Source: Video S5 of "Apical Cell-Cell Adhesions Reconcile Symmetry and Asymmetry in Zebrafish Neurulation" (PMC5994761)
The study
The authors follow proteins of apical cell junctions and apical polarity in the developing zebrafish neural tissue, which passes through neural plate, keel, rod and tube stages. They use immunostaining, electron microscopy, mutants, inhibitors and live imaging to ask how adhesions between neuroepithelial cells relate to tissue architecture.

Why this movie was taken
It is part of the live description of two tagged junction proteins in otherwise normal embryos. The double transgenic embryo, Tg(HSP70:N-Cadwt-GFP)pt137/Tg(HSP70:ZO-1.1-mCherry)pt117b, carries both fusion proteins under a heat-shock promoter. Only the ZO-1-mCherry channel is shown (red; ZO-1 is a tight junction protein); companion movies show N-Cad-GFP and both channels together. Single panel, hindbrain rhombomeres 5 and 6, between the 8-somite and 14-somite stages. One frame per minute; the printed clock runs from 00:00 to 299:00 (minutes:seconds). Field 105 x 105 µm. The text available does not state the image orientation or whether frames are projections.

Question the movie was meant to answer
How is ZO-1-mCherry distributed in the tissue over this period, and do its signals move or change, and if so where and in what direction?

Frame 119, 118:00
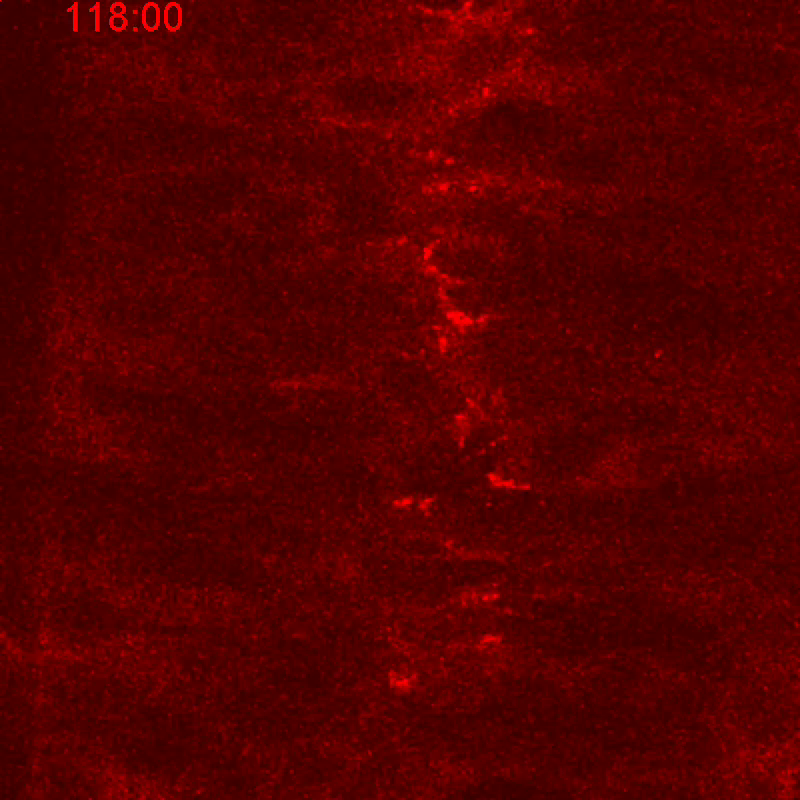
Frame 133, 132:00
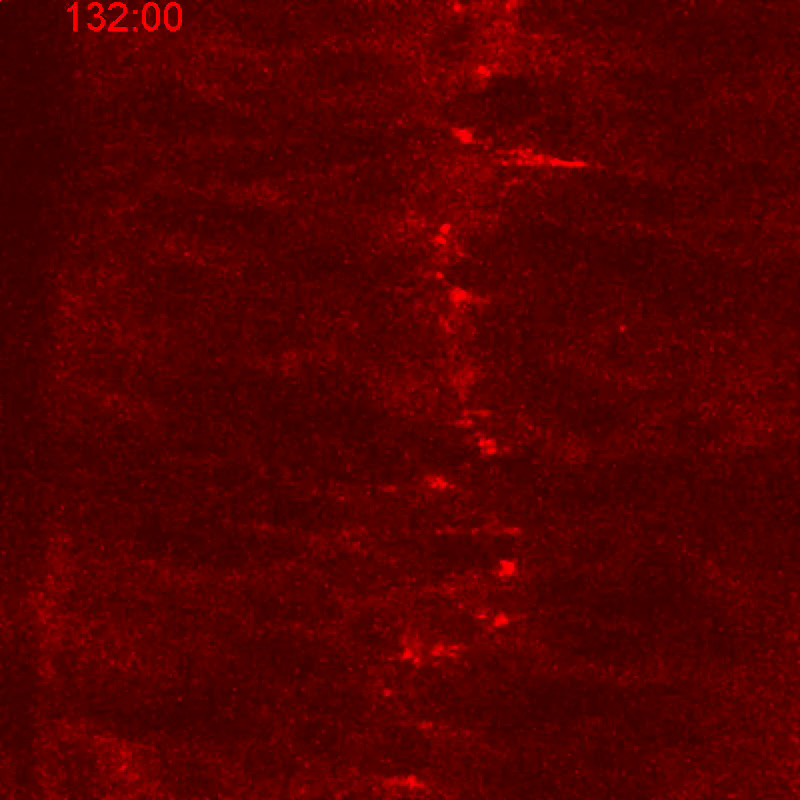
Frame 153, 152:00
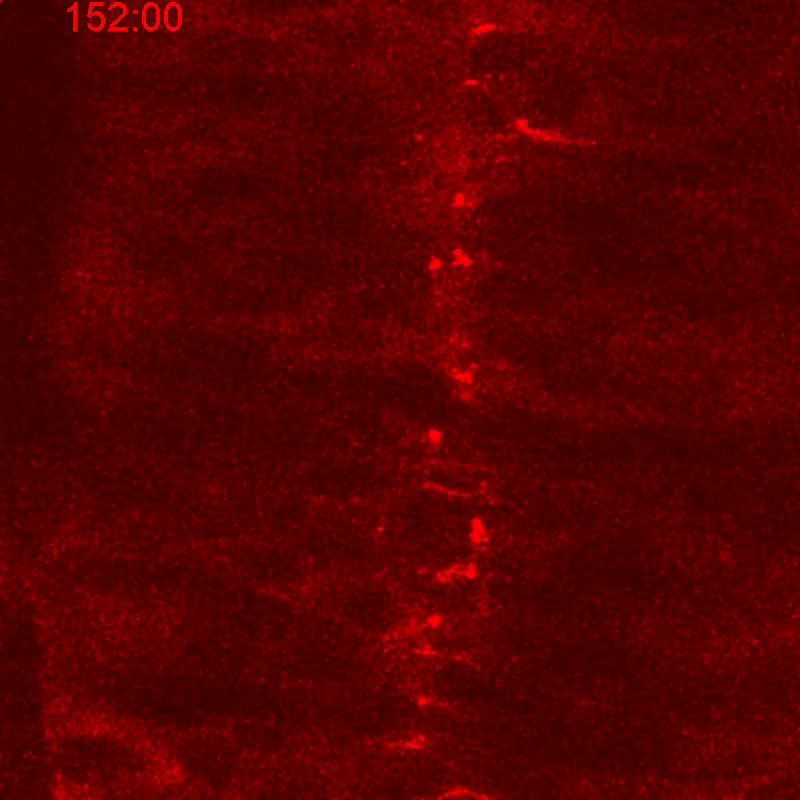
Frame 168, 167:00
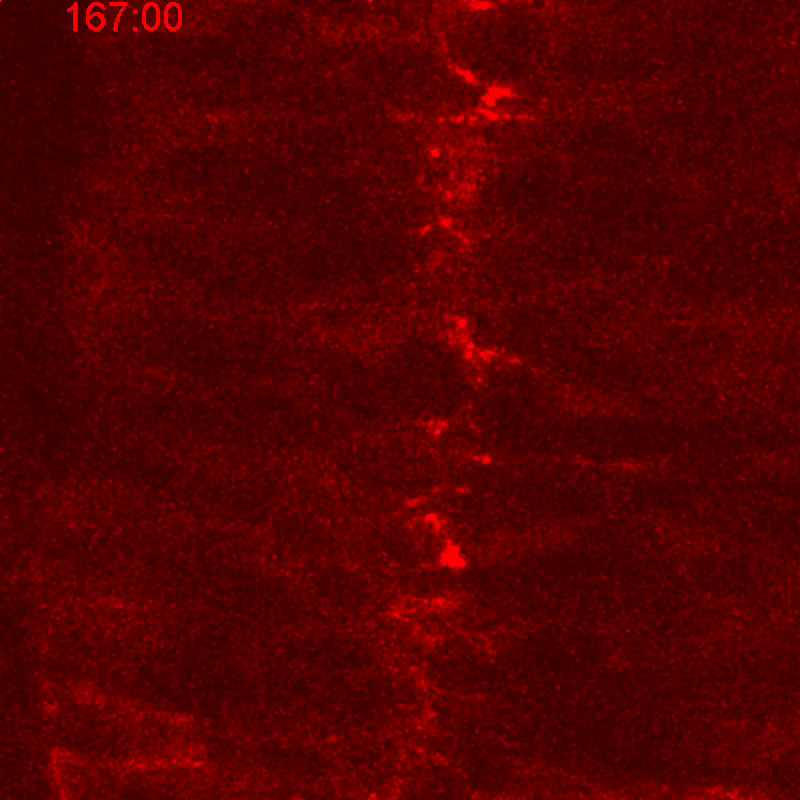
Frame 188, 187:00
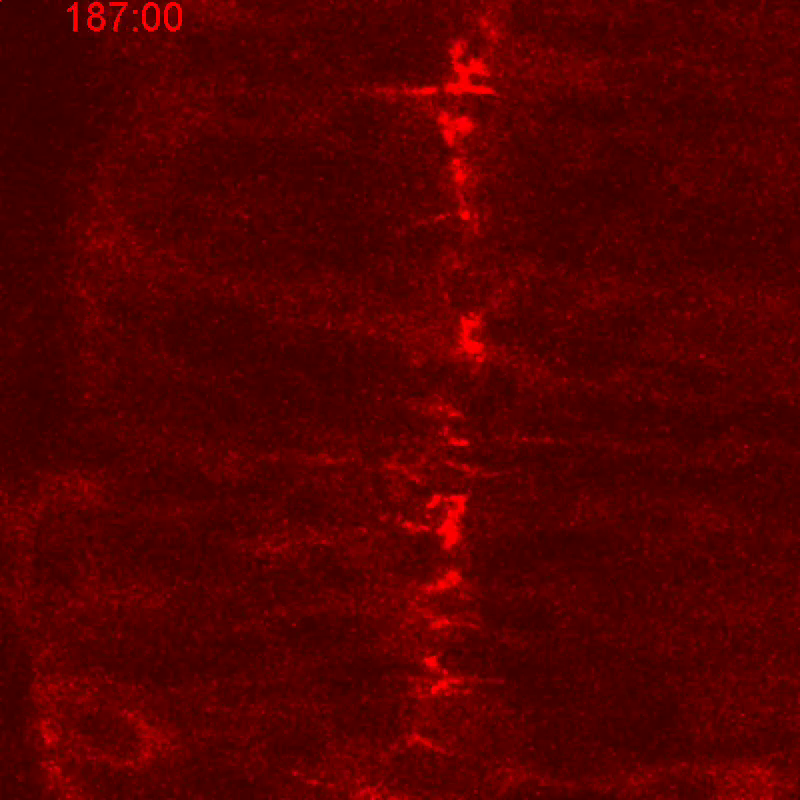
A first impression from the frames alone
A ZO-1 arc about 10 µm long appears between new daughters within about a minute. Seen: at 152:00 only the lateral streak and its bright inner end are present; at 153:00 a continuous arc extends from it. The notes place this between two daughters in the N-Cad movie and list four similar cases. The rise is much faster than the roughly 0.2-0.7 µm/min inward movement of foci. Inference: division supplies midline ZO-1 by a second route, either rapid recruitment to the new interface or neighbouring junctions drawn into the furrow.

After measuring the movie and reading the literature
ZO-1 lines the furrow in some midline divisions
When cells near the zebrafish hindbrain midline divide, the junction protein ZO-1 can appear along the new furrow within a minute or so, clearly in 6 of 10 dividing cells of one embryo, but whether it is newly recruited, pulled in, or tilted into view cannot be told.

The decisive tests, 3D imaging at seconds, photoconversion, labelled neighbours and blocked division, cannot be run on these movies. Where the ZO-1 comes from is therefore untested, and "a second route of supply to the midline" is not established.

What is seen: at 152:00 a cell beside the midline is furrowing; at 153:00 a ZO-1 line runs through the furrow region, from the lateral streak to a small focus already present at the cell's upper left. Path coverage was at most 0.66 in the eight frames before, complete in the next five, and never above 0.16 on off-midline null paths, though the measured path also shortened. There is no splice or display jump. N-Cad shows rounding, furrowing and two daughters at these frames.

The position needs correcting. Over its upper half the daughters are 5.4 um apart and ZO-1 follows the midline-side daughter; the line later borders the next rounding cell above. A neighbour in the gap is inferred, for this one cell.

Counts are from one embryo. By eye, 6 of 10 dividing cells showed clear new furrow ZO-1, two weak, two none. Measured in all ten, sister-facing membrane exceeded the far side in 18 of 20 daughters, but adjacent sides in only 16 of 20, and reached 60 units in five cells. Since that side is often the midline, where ZO-1 collects anyway, this count is weaker than it looks. The one independent movie gave no test.

Before division, all ten mothers already had ZO-1 on an equatorial quadrant, so carrying it in is possible; seven also had it at a pole, so the finding is not specific. Against carrying from the streak, the streak lost nothing measurable while the arc tripled local signal. Against net gain, the larger window shows none, and other divisions are mixed: A and E rise, G does not. Two cells bore arcs while still round. Carried-in or exposed junctions remain the best reading at 0.5, recruitment 0.27, tilt or focus 0.21.

The source paper does not describe this. Its Figures 1, 4, S1 and S4 show fixed tissue; S1E marks one C-division without resolving furrow ZO-1, and Video S6 contains the event uncommented. The nearest opened work shows N-cadherin concentrating in these furrows with neighbours ingressing in 21 of 21 (PMC7774892); Pard3-GFP at the furrow is also known (PMC2791883). What is left is a live ZO-1 example of known behaviour.

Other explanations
1. Rapid recruitment from cytoplasm to the furrow cortex or new interface. For: threefold in-plane rise without streak loss; box totals rise in A (96->285) and E (176->458 in two frames). Against: pre-existing equatorial ZO-1 in 10/10 mothers; G box flat, B only regained its earlier level. Probability 0.27.
2. A pre-existing ring tilts into the plane, or focus shifts, as the cell divides. For: apparently single-plane images (inferred), y step at 152-154, arcs on still-round cells H and I, no net gain in the larger window. Against: furrow-side excess over far side in most daughters, timing with furrowing. Probability 0.21.
3. Splice, scaling or noise: against, checks. Probability 0.02.
A general alternative for the 10-cell count: sister-facing membrane often is the midline, where ZO-1 already collects, so sister-facing excess alone does not prove division-driven placement.
The reader's speed argument does not establish a second route: the furrow itself closes in 1-2 frames.

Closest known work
Nearest: PMC7774892 (opened, keyword passages): C-divisions in the zebrafish neural keel and rod; Cdh2-GFP concentrates in the furrow and neighbours ingress in 21 of 21. Same tissue, stage and geometry. Left as new: live ZO-1 at such furrows, in 6 of 10 cells of one embryo.
PMC2791883 (opened): review; Pard3-GFP at the C-division furrow or abscission plane; Caco-2 cysts place ZO-1 and aPKC at furrow or midbody. Differs in protein or system.
PMC3623869 (opened): Pard3-GFP at furrow or abscission plane; midline localization persists with C-division blocked, which speaks against division as a required supply.
PMC4976216 (opened): MDCK, apical initiation site including ZO-1 and cingulin at the midbody in late telophase.
PMC3742740 (abstract only): ZO-1 in cytokinesis of NCI-H460 cells.

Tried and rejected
Larger-window mass balance: no net gain, midline and drift contaminate. Fixed boxes in five other divisions: A and E rise sharply, C slowly (188->364), B returns to its earlier level, G flat. Hand-chosen lines in five positive cases were biased, so all ten were measured: H and G-right went against, and excess over side sectors held in only 8/10. Mother test: equatorial ZO-1 in 10/10 but polar ZO-1 in 7/10, so it does not discriminate. Splice and display artefact rejected. Purely daughter-daughter placement rejected for the upper half of the main arc.

